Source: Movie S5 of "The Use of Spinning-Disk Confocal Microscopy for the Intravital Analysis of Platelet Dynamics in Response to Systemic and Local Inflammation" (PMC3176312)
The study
The authors label platelets inside living, anaesthetised mice and film them by spinning-disk confocal microscopy in several tissues, with and without an inflammatory stimulus (bacterial LPS).

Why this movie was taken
It is the low-magnification view of the liver of an LPS-treated mouse, to be set against untreated livers. The mouse is C57BL/6, filmed 4 h after 1 mg/kg intravenous LPS. Red is PE-conjugated anti-CD49b, injected intravenously, which labels platelets (about 3 µm across) and also rare NK cells, which are larger and fainter. Blue is Alexa Fluor 647-conjugated anti-Gr-1, labelling neutrophils. The vessel walls are not labelled. Colours are captured one after another, so a fast-moving object can appear displaced between colours. Single panel with a black border; 10× objective; scale bar 40 µm. The frame interval is not stated and no clock is printed.

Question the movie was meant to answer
How do platelets behave in the liver vessels of an LPS-treated mouse, and what, if anything, do they contact?

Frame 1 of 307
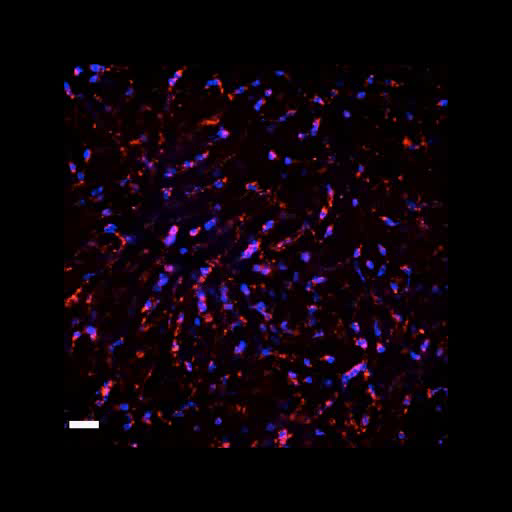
The liver's blood runs through sinusoids, capillaries barely wider than a leukocyte, that drain toward central veins. Endothelium, Kupffer cells and hepatocytes are unlabelled here, so the blood cells alone trace the channels. In an uninflamed liver most platelets pass through quickly and few neutrophils stay. From other work, LPS sensed through TLR4 makes neutrophils arrest in sinusoids, largely by CD44 binding hyaluronan on the endothelium, and platelets can then stick to them. The movie tests whether platelets still flow freely, or stop, and on what.

Four hours after LPS, the liver appears heavily loaded with neutrophils: well over a hundred Gr-1-positive cells fill this field of about half a millimetre. Many are elongated and lined up in rows, as expected of cells fitted into narrow sinusoids, and some rows converge, probably toward a draining vein. CD49b signal forms dots and short strings along the same paths, and much of it caps or overlaps neutrophils. One body about 40 µm long is probably several neutrophils in file, with platelets on them. Some neutrophils carry little CD49b, and some platelet strings have no neutrophil beside them.

This suggests platelet–neutrophil contact, but at 10× overlap could be mere proximity in a tight channel. Only persistence over later frames can show adhesion.

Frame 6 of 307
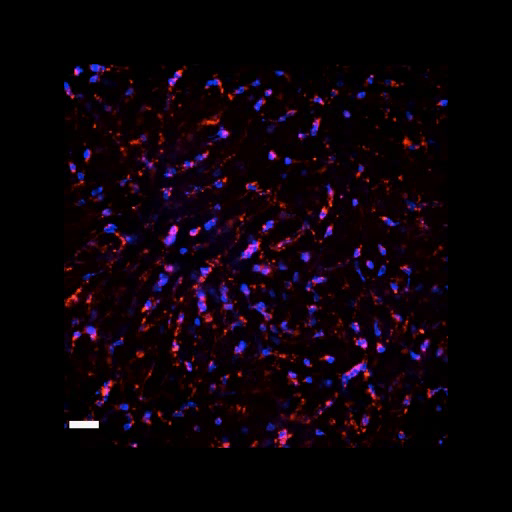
The neutrophils and platelets look unchanged, but this cannot yet count as arrest: frames 1 to 6 show one acquired image, merely sharper after the first frame. What the clearer picture adds is where the platelets lie. More than half of the bright CD49b signal sits on or within about 3 µm of a Gr-1 cell, although those zones cover only about 11% of the field, so the association is roughly five times what random scatter would give. The long body thought to be several neutrophils in file carries CD49b-rich patches along its length, and many single neutrophils have a cap at one end.

Both cell types are confined to the same narrow sinusoids, so part of this excess is simply shared channels, and adhesion still needs the contacts to outlast new images. A substantial minority of platelet dots lies well away from any neutrophil. Endothelium, Kupffer cells or a neutrophil out of focus could hold those, or they may be passing.

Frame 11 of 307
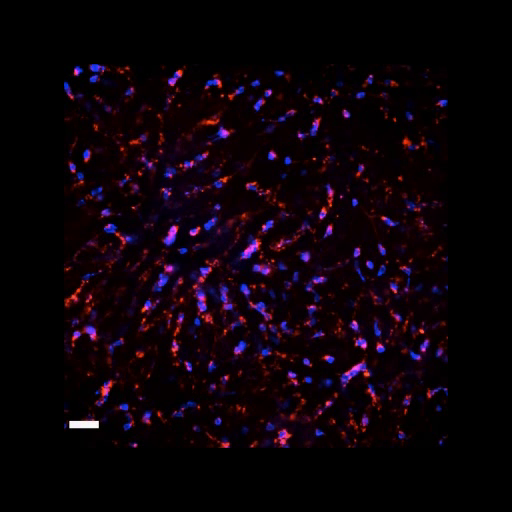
In the first genuinely new image, most neutrophils keep their places and most of their CD49b-rich caps, including those on the long file of cells. This is the first real evidence that the contacts outlast a moment, since passing platelets would have been replaced.

Blood still seems to move around them. A thin, smooth, forked CD49b streak about 50 µm long now runs between neutrophils toward the right, where there was none, while the streak that trailed from a neutrophil in the upper middle has gone. Smooth unbroken lines differ from the dotted strings of stationary platelets, and are probably platelets passing fast enough to smear within one exposure. At least some sinusoids are therefore likely perfused, which weakens stalled blood as a general explanation for the immobile platelets, though individual channels could be plugged.

Two neutrophils that carried little CD49b now show a small spot, one near the centre of the converging rows and one in the upper right. Each is seen in this image only, so passing contact, capture and a small focus change are all possible.

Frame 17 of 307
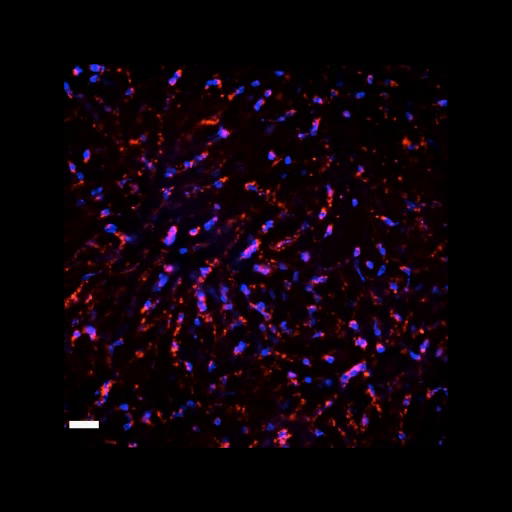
The neutrophils stay put and keep most of their platelets through a second new image. The file of cells and the pairs and rows in the converging sinusoids hold both position and CD49b pattern, and no neutrophil visibly crawls, as firm adhesion predicts.

The mobile fraction is small and faint, and it changes from one image to the next. The forked CD49b streak toward the right has largely faded, while a thin curved streak has appeared to the left of the converging rows. It is present in one acquired image so far, so a single platelet smeared during the exposure could produce it, as could a stream of platelets or a few loosely held ones slightly out of focus. A short CD49b segment also now lies between two neighbouring neutrophils above centre, too brief so far to call captured. The contrast between stable caps and fleeting streaks suggests that held and flowing platelets coexist in these sinusoids.

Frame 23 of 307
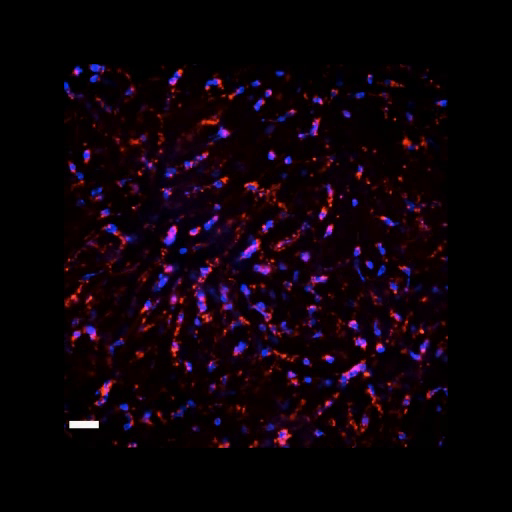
The inflamed sinusoids seem still to be recruiting cells while those already arrested stay put. A rounded, neutrophil-sized body carrying both Gr-1 and CD49b now sits among the converging rows, where there was none in the previous image; it appears in one step at frame 20. It is probably a neutrophil that was carried in and lodged, either bringing platelets with it or gathering them very soon after stopping, though a cell rising into focus cannot be excluded.

Platelets also seem to be accumulating beside a neutrophil above centre, where scattered dots have become a denser, branching CD49b cluster, and a few new dots sit just above a neutrophil left of centre. These gains are seen in a single new image, so a slight focus shift could contribute, although neighbouring cells look equally sharp.

The short CD49b segment between the two neutrophils above centre has gone, so that contact, if it was one, was transient. Brief encounters thus coexist with platelet attachments that last.

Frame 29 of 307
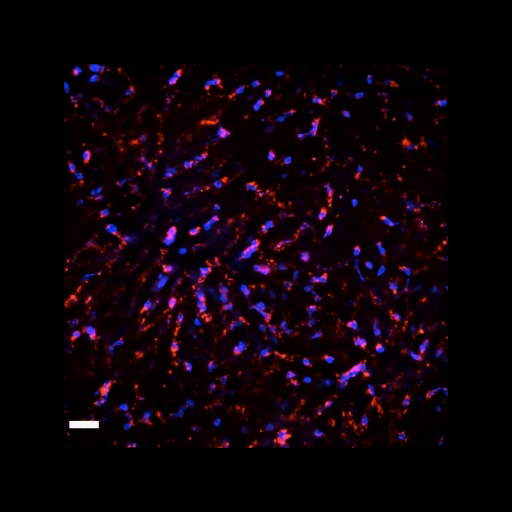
The neutrophil scaffold stays fixed while the platelets on it turn over unevenly. The branching CD49b cluster beside the neutrophil above centre has thinned to separate dots by frame 26, while that neutrophil keeps its own cap. Platelets there were probably only loosely held, so the gain was transient. Over the same step CD49b increases next to a neutrophil near the convergence of the rows. Opposite changes in neighbouring sites favour real loss and capture, although small local focus shifts remain possible.

The recently arrived double-positive body slips roughly 5 µm along its channel by frame 26 and becomes longer and brighter. That fits a neutrophil settling into a narrow sinusoid soon after lodging, with CD49b moving along with it; whether it has now stopped needs a later image.

A thin CD49b streak again trails from the upper-middle neutrophil, suggesting platelets still pass through that channel intermittently.

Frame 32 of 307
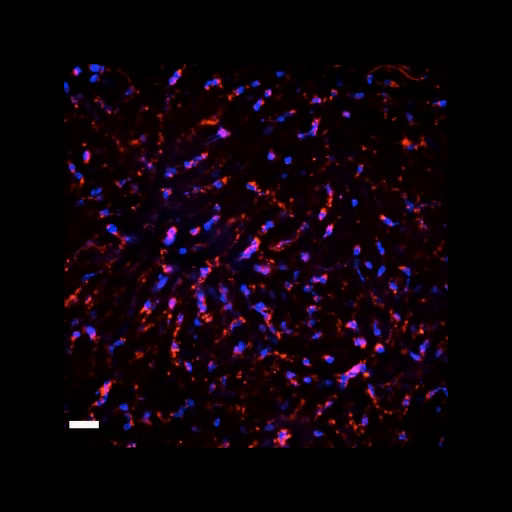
Blood still flows past the arrested neutrophils: a thin, continuous CD49b line about 80 µm long now curves past a neutrophil near the upper-right edge, where there was none at frame 29. Its smooth, unbroken path differs from the dotted strings of stationary platelets. It is probably one or more platelets travelling fast enough to smear along a sinusoid within an exposure, the clearest sign so far that at least one channel is open.

Elsewhere, platelets are redistributing along channels that hold fixed neutrophils. Below and to the right of the converging rows, CD49b now extends from an elongated neutrophil's cap toward the next neutrophil along. Below the long file of cells, a branched CD49b clump has become a string running from its neighbouring neutrophil. Capture from flow or stretching of loosely held platelets could explain both, though a slight focus change might contribute. The file itself and most other capped neutrophils stay put, so firm adhesion and local platelet turnover continue side by side.

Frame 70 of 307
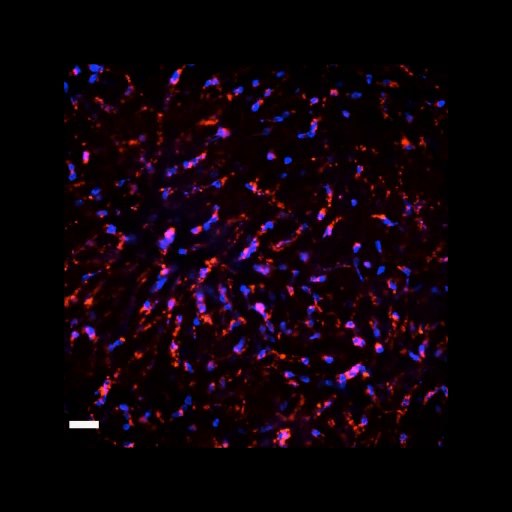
Most neutrophils remain anchored over this much longer interval, while the platelets on individual cells change. The clearest gain is below the converging rows: an elongated neutrophil whose head carried almost no CD49b has a bright, rounded double-positive head in one step at frame 62, and keeps it. It either captured a platelet clump or was joined by a platelet-bearing neutrophil; overlap cannot separate these. Its neighbours show no matching jump, so a focus shift is less likely. Near the convergence, the brightest double-positive body also gains a second stretch of Gr-1 behind it by frame 50, probably another neutrophil in line.

Not every neutrophil is fixed. Near the left edge, one leaves the CD49b patch it touched, moves nearly 10 µm and settles against a neighbour by frame 62. The patch stays behind, so something other than that neutrophil holds it. Another at the convergence loses much of the CD49b along one edge yet stays put, so its arrest does not seem to depend on those platelets.

The long CD49b line near the upper-right edge is gone by frame 38, consistent with brief passage through an open sinusoid.

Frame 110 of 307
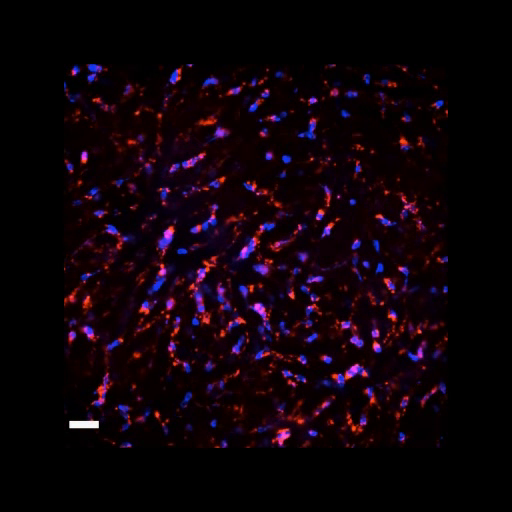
Arrest in these sinusoids is not permanent. Near the left edge, the neutrophil that had moved against its neighbour disappears between frames 74 and 80, while the neighbour stays equally sharp and the CD49b patch it had left remains. It probably detached into flow. In the upper left, another neutrophil moves about 10 µm along its channel and draws close to the row of cells ahead of it. Most others hold.

The long file now resolves into at least two bodies: its end neutrophil separates, leaving a main body about 30 µm long, with CD49b beside the gap and, from about frame 90, a new patch on the far side. Several cells in line, with platelets at their surfaces and junctions, remains the best reading.

Platelets rearrange around them. Below the converging rows, a clump between two neutrophils becomes a thin beaded string by frame 97, probably spread by flow. A thick string toward the lower left thins by frame 90, whereas toward the upper right scattered platelets become a denser branched cluster around Gr-1 by frame 103. A neutrophil above the end of the file also gains CD49b. Opposite changes favour local exchange over focus.

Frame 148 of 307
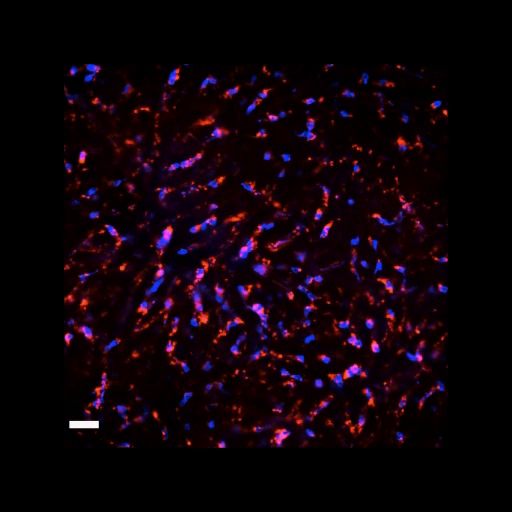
Most neutrophils remain arrested, but some shift, so the scaffold is not completely fixed. Toward the lower right, two neutrophils sat end to end with CD49b on both. In one step at frame 116 the upper one separates, landing about 13 µm away, rounder and still CD49b-positive, and it then holds while its partner stays put with its cap. This far exceeds the slight drift shared by the whole field. A quick slip under flow followed by renewed arrest fits the suddenness, though a short crawl is possible. The retained signal suggests that its platelets travelled with it. Toward the left, another neutrophil creeps a few micrometres along its sinusoid, a slower movement that looks more like crawling.

Near the long file, a rounded neutrophil becomes distinct by frame 123 and then holds. It may have lodged there, but diffuse Gr-1 signal was already present, so it could have moved up into focus.

Platelets also build up away from Gr-1 signal: a CD49b string at the edge of the converging rows thickens and persists. Endothelium or Kupffer cells could hold it, so neutrophils are probably not the only anchor.

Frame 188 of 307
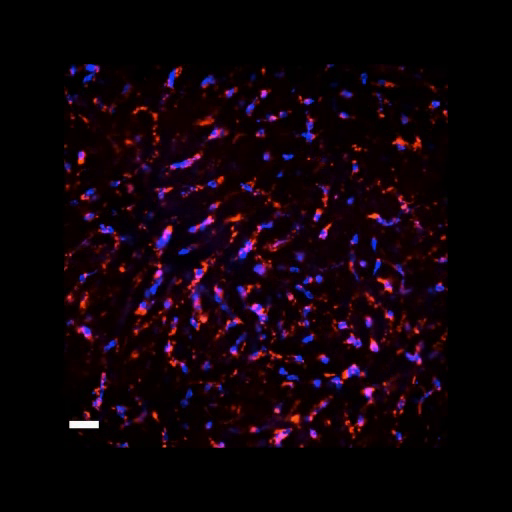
Some neutrophils now clearly crawl along their sinusoids. Toward the right, one has advanced about 20 µm since the start in small, steady steps, and most of the CD49b cap it began with has gone. To the left of the converging rows, another pulls back 5–10 µm from the curved CD49b string it had touched and folds into a bent shape by frame 161. The string stays, so endothelium or Kupffer cells, unlabelled here, may anchor it.

Recruitment continues too. Below the long file, a neutrophil becomes strongly Gr-1- and CD49b-positive in one step at frame 182, probably because a platelet-bearing neutrophil lodged against it. Near the left edge a double-positive neutrophil is missing by frame 168, but it had already been creeping to the border of the field, so it more likely left view than detached.

Near the lower edge, a rounded CD49b body without Gr-1 becomes bright by about frame 188. It spans about 12 µm, far larger than one platelet, so it is probably a platelet aggregate or an NK cell. A neutrophil below the converging rows loses the CD49b at its tip by about frame 175 without moving, while a clump near the upper-right edge enlarges.

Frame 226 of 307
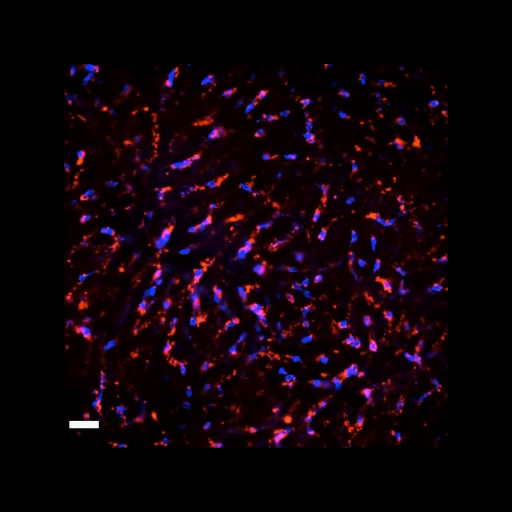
Platelets continue to exchange on slowly shifting neutrophils, and cells that carried almost none can acquire some. Above centre, one of two neighbouring neutrophils gains CD49b on its body by about frame 194, and the other grows a short string pointing toward it by about frame 224. The first elongates and creeps several micrometres away meanwhile, so capturing platelets does not halt it. Farther up, CD49b comes to bridge the gap between two stationary neutrophils by about frame 207. Low platelet load therefore does not mark a neutrophil as unable to bind them.

Toward the left, another crawling neutrophil gathers CD49b at its leading end, so platelets can also ride on a moving cell. The cell that had bent left of the convergence is now more compact and again close to the curved string.

Platelets also leave. The arched string in the upper left loses much of its bend while its straight limb holds, and the clump near the upper-right edge becomes two. The large CD49b body without Gr-1 near the lower edge shifts about 8 µm at frame 224, as a mobile NK cell or a loosened aggregate would. Between two neutrophils in the lower right, diffuse Gr-1 signal appears and persists, probably another cell slightly out of focus.

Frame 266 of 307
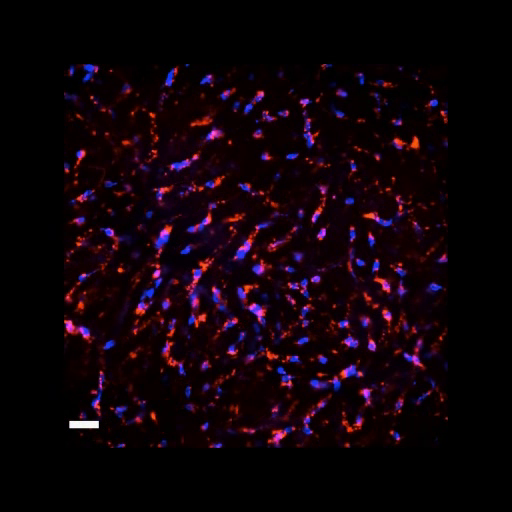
The inflamed sinusoids still seem to recruit neutrophils: near the left edge, a bright double-positive body appears beside an arrested neutrophil in one step, between frames 239 and 246, then holds through frame 266. Faint Gr-1 signal already lay there, so this could be a platelet-bearing neutrophil that lodged against its neighbour, or one that rose into focus. The neighbour changes little, which makes a general focus shift less likely.

Platelet capture takes different courses on the two neutrophils above centre. The short string on one draws in to a compact cap at the cell's edge by about frame 250 and stays, as expected of firmly bound platelets. The other neutrophil loses about half of its CD49b and keeps creeping away, so its new platelets neither lasted well nor stopped it.

Near the lower edge, the large CD49b body without Gr-1 is gone by about frame 230, soon after it had shifted. A circulating NK cell moving on or an aggregate breaking loose would both fit.

The compact cell left of the convergence rounds further and now carries CD49b at the end facing the curved platelet string, which stays anchored. The rest of the scaffold, including the shortened file, is largely unchanged.

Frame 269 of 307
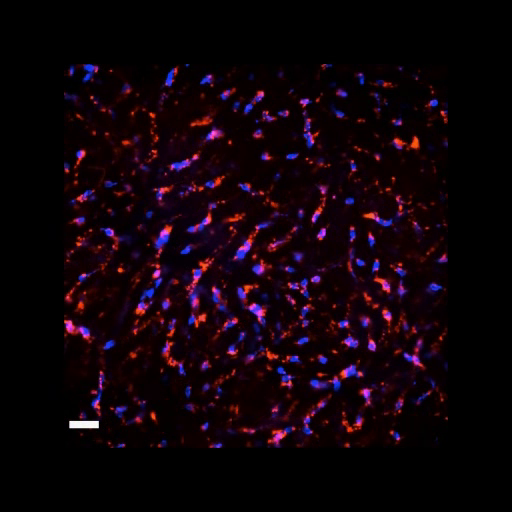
Neither neutrophil arrest nor platelet attachment can be judged over these three frames, because they show the same acquired image as frame 266. The cells in the converging rows, the rounded cell left of them and the double-positive body that recently arrived near the left edge are simply being shown again.

The stillness therefore says nothing about how fast platelets exchange, whether blood is flowing or how firmly the newest cells are held. The evidence for adhesion remains what it was: caps that survived many earlier changes of image.

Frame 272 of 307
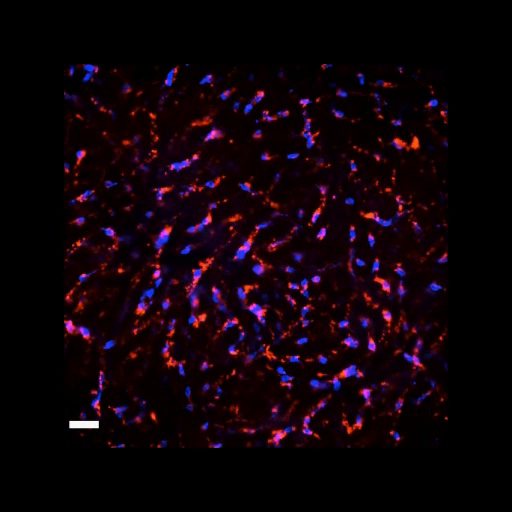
The neutrophils stay arrested while the platelets beside them appear rearranged, but much of that change may be a slight shift in focal depth. Near the centre of the field, the rounded neutrophil keeps its place while the loose CD49b dots above it become a string running diagonally past it. Farther down, a compact platelet clump becomes more elongated and branched, and a beaded curve now links two neutrophils to its left. In the upper part of the field, CD49b again bridges the gap between two stationary neutrophils.

Flow spreading loosely held platelets along the sinusoids could produce these strings. However, dots sharpen or fade in many separate channels at once, so platelets already present could simply have come into focus. None of these changes can yet be called capture. The persistence of most large CD49b caps, including those in the long file, still supports firm adhesion.

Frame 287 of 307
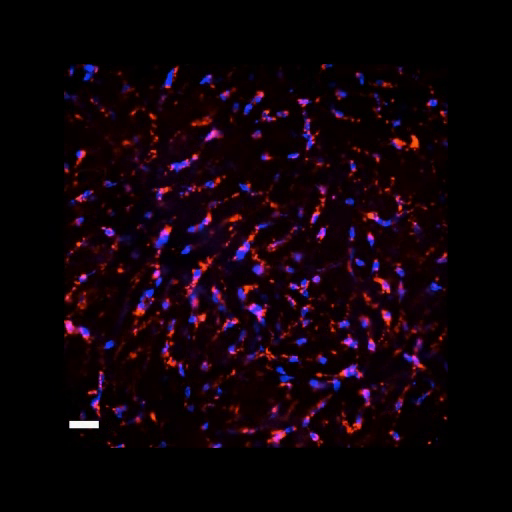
Most neutrophils stay arrested while small amounts of CD49b are lost and gained between them. The beaded platelet curve linking two neutrophils below the centre largely disappears, and the platelet bridge in the upper part of the field thins again, although the neutrophils at both ends hold. Farther right, a neutrophil that carried little CD49b has a distinct patch by about frame 285, and CD49b becomes clearer at the junctions of a tight trio of neutrophils near the centre. These opposite changes fit weak, reversible attachment, with some flicker from focus.

The string past the rounded central neutrophil remains, so those platelets are probably held rather than passing, though whether they were newly captured at frame 272 stays unresolved.

Near the lower edge, one neutrophil of a closely packed pair ends about 10 µm farther along, separate and CD49b-positive, while its partner holds. A short crawl or slip with attached platelets is likely, as seen earlier in another pair.

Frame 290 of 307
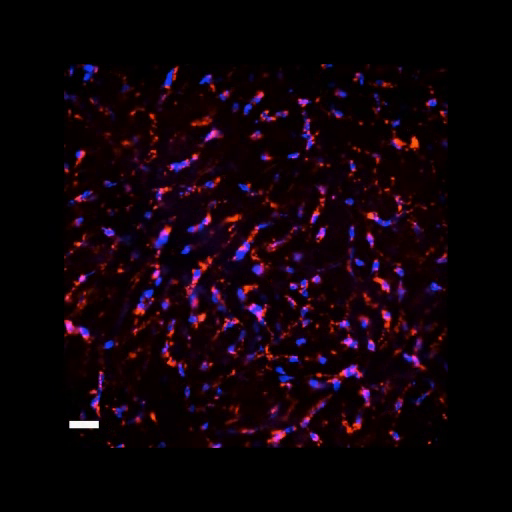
The neutrophils stay arrested over these three frames, including the tight trio near the centre and the long file, and nearly all keep their large CD49b caps. Exchange is confined to the loosely held platelets between them.

The string running past the rounded central neutrophil shortens to a compact piece above it, losing the stretch that reached the cell, although some CD49b remains at the neutrophil's edge. At least part of that string was therefore less firmly held than I suggested at frame 287. Farther down, a thin CD49b strand now extends from a platelet-laden neutrophil toward the branched clump below it, and dots more clearly join that clump to the neutrophil beside it.

Flow pulling weakly attached platelets along the sinusoids, or passing platelets catching briefly, could produce these links. They are faint and new, so a slight focus change remains possible, and only persistence would show capture.

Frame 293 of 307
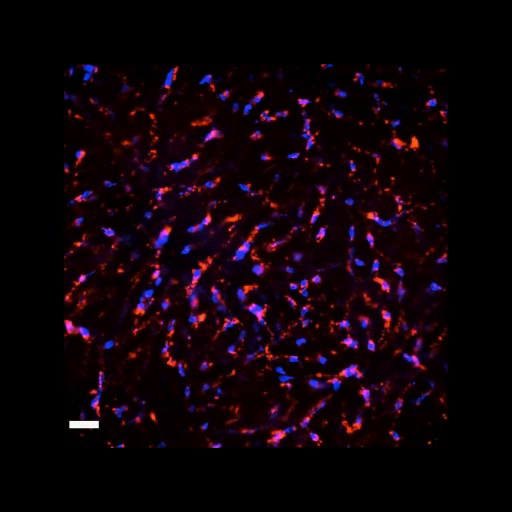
These frames add nothing about the neutrophils or their platelets, because frame 293 shows the same acquired image as frame 290. The thin strand from the platelet-laden neutrophil to the branched clump, the dots joining that clump to its neighbour and the shortened string above the central neutrophil are all as they were, down to the faintest dots.

The new links have therefore not yet been tested, and cannot be called captured platelets. The case for platelet–neutrophil adhesion rests on caps that have outlasted many changes of image. For the same reason, the absence of moving streaks here says nothing about whether blood is flowing.

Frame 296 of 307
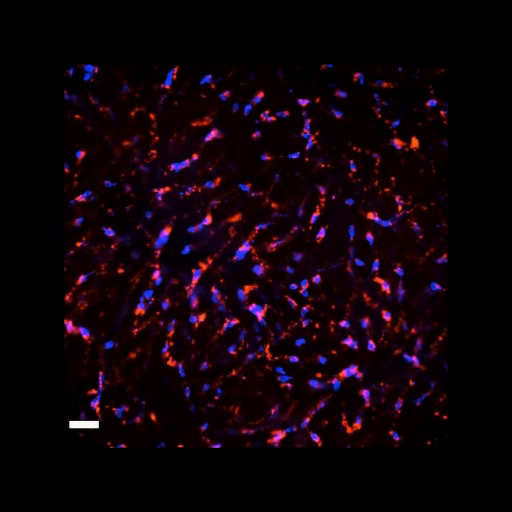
The neutrophils stay in place while the loosely attached platelets between them rearrange in several sinusoids at once. Beside the elongated, platelet-rich neutrophil at the edge of the converging rows, the compact CD49b piece becomes a beaded string reaching past the rounded central neutrophil again. Its shortening at frame 290 need not have meant detachment; the platelets may shift back and forth in flow or pass through focus. Left of that neutrophil, scattered dots now form a beaded line toward a platelet-laden cell.

Losses accompany these gains. Toward the right, one neutrophil's broad CD49b cap shrinks to a narrower patch, and a nearby platelet cluster loses its link to its neutrophil, yet both cells hold. The strand and dots joining the branched clump to its neighbours persist, which modestly favours attachment there.

This is one new image after a repeated one, so the exchange looks more abrupt than it is; the overall pattern changes no more than at any other step. Caps that survive such steps remain the firmest evidence of platelet–neutrophil adhesion.

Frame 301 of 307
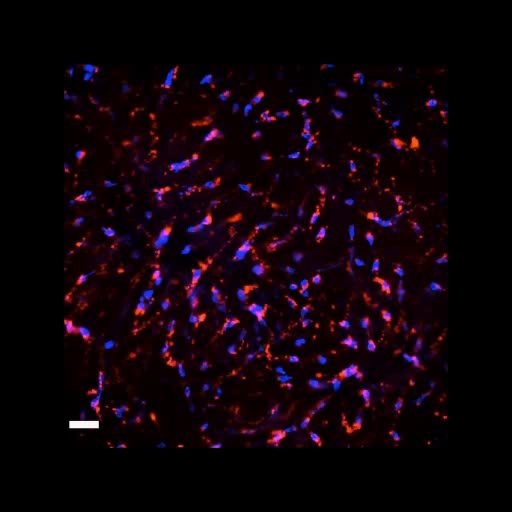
Frames 297 to 301 show the same acquired image as frame 296, so neither the neutrophils nor the platelets held beside them have been observed again. The beaded CD49b string past the rounded central neutrophil, the dotted line to its left and the narrowed cap toward the right are unchanged; the thinnest strings look more broken at the end only because the picture coarsens.

The newest strings therefore cannot yet be separated into platelets captured in the sinusoids and platelets that had merely paused or come into focus, and the lack of moving streaks says nothing about flow. The case for platelet–neutrophil adhesion still rests on the caps that outlasted many earlier rearrangements.

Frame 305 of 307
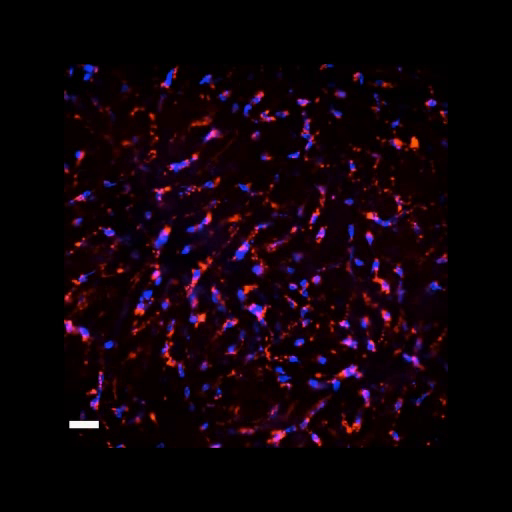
The neutrophils stay arrested with their large CD49b caps, including those on the long file, while loosely held platelets change once, at frame 302, and then hold unchanged. A single step followed by stillness again fits one acquired image repeated, so this counts as one new observation rather than four.

The string past the rounded central neutrophil becomes more broken but mostly survives a change of image, which modestly favours held platelets there. Below the centre, a neutrophil now carries a thin CD49b line along its lower edge, and the dots linking the branched clump to the neutrophil beside it form a clearer chain. Above the converging rows, an isolated platelet clump becomes smaller and dimmer. Capture and partial detachment could explain these opposite changes, as could a slight focus shift.

A faint, smooth CD49b streak about 45 µm long also appears in the upper part of the field, where there are no neutrophils. It is probably a platelet moving during the exposure, suggesting that some sinusoids remain perfused.

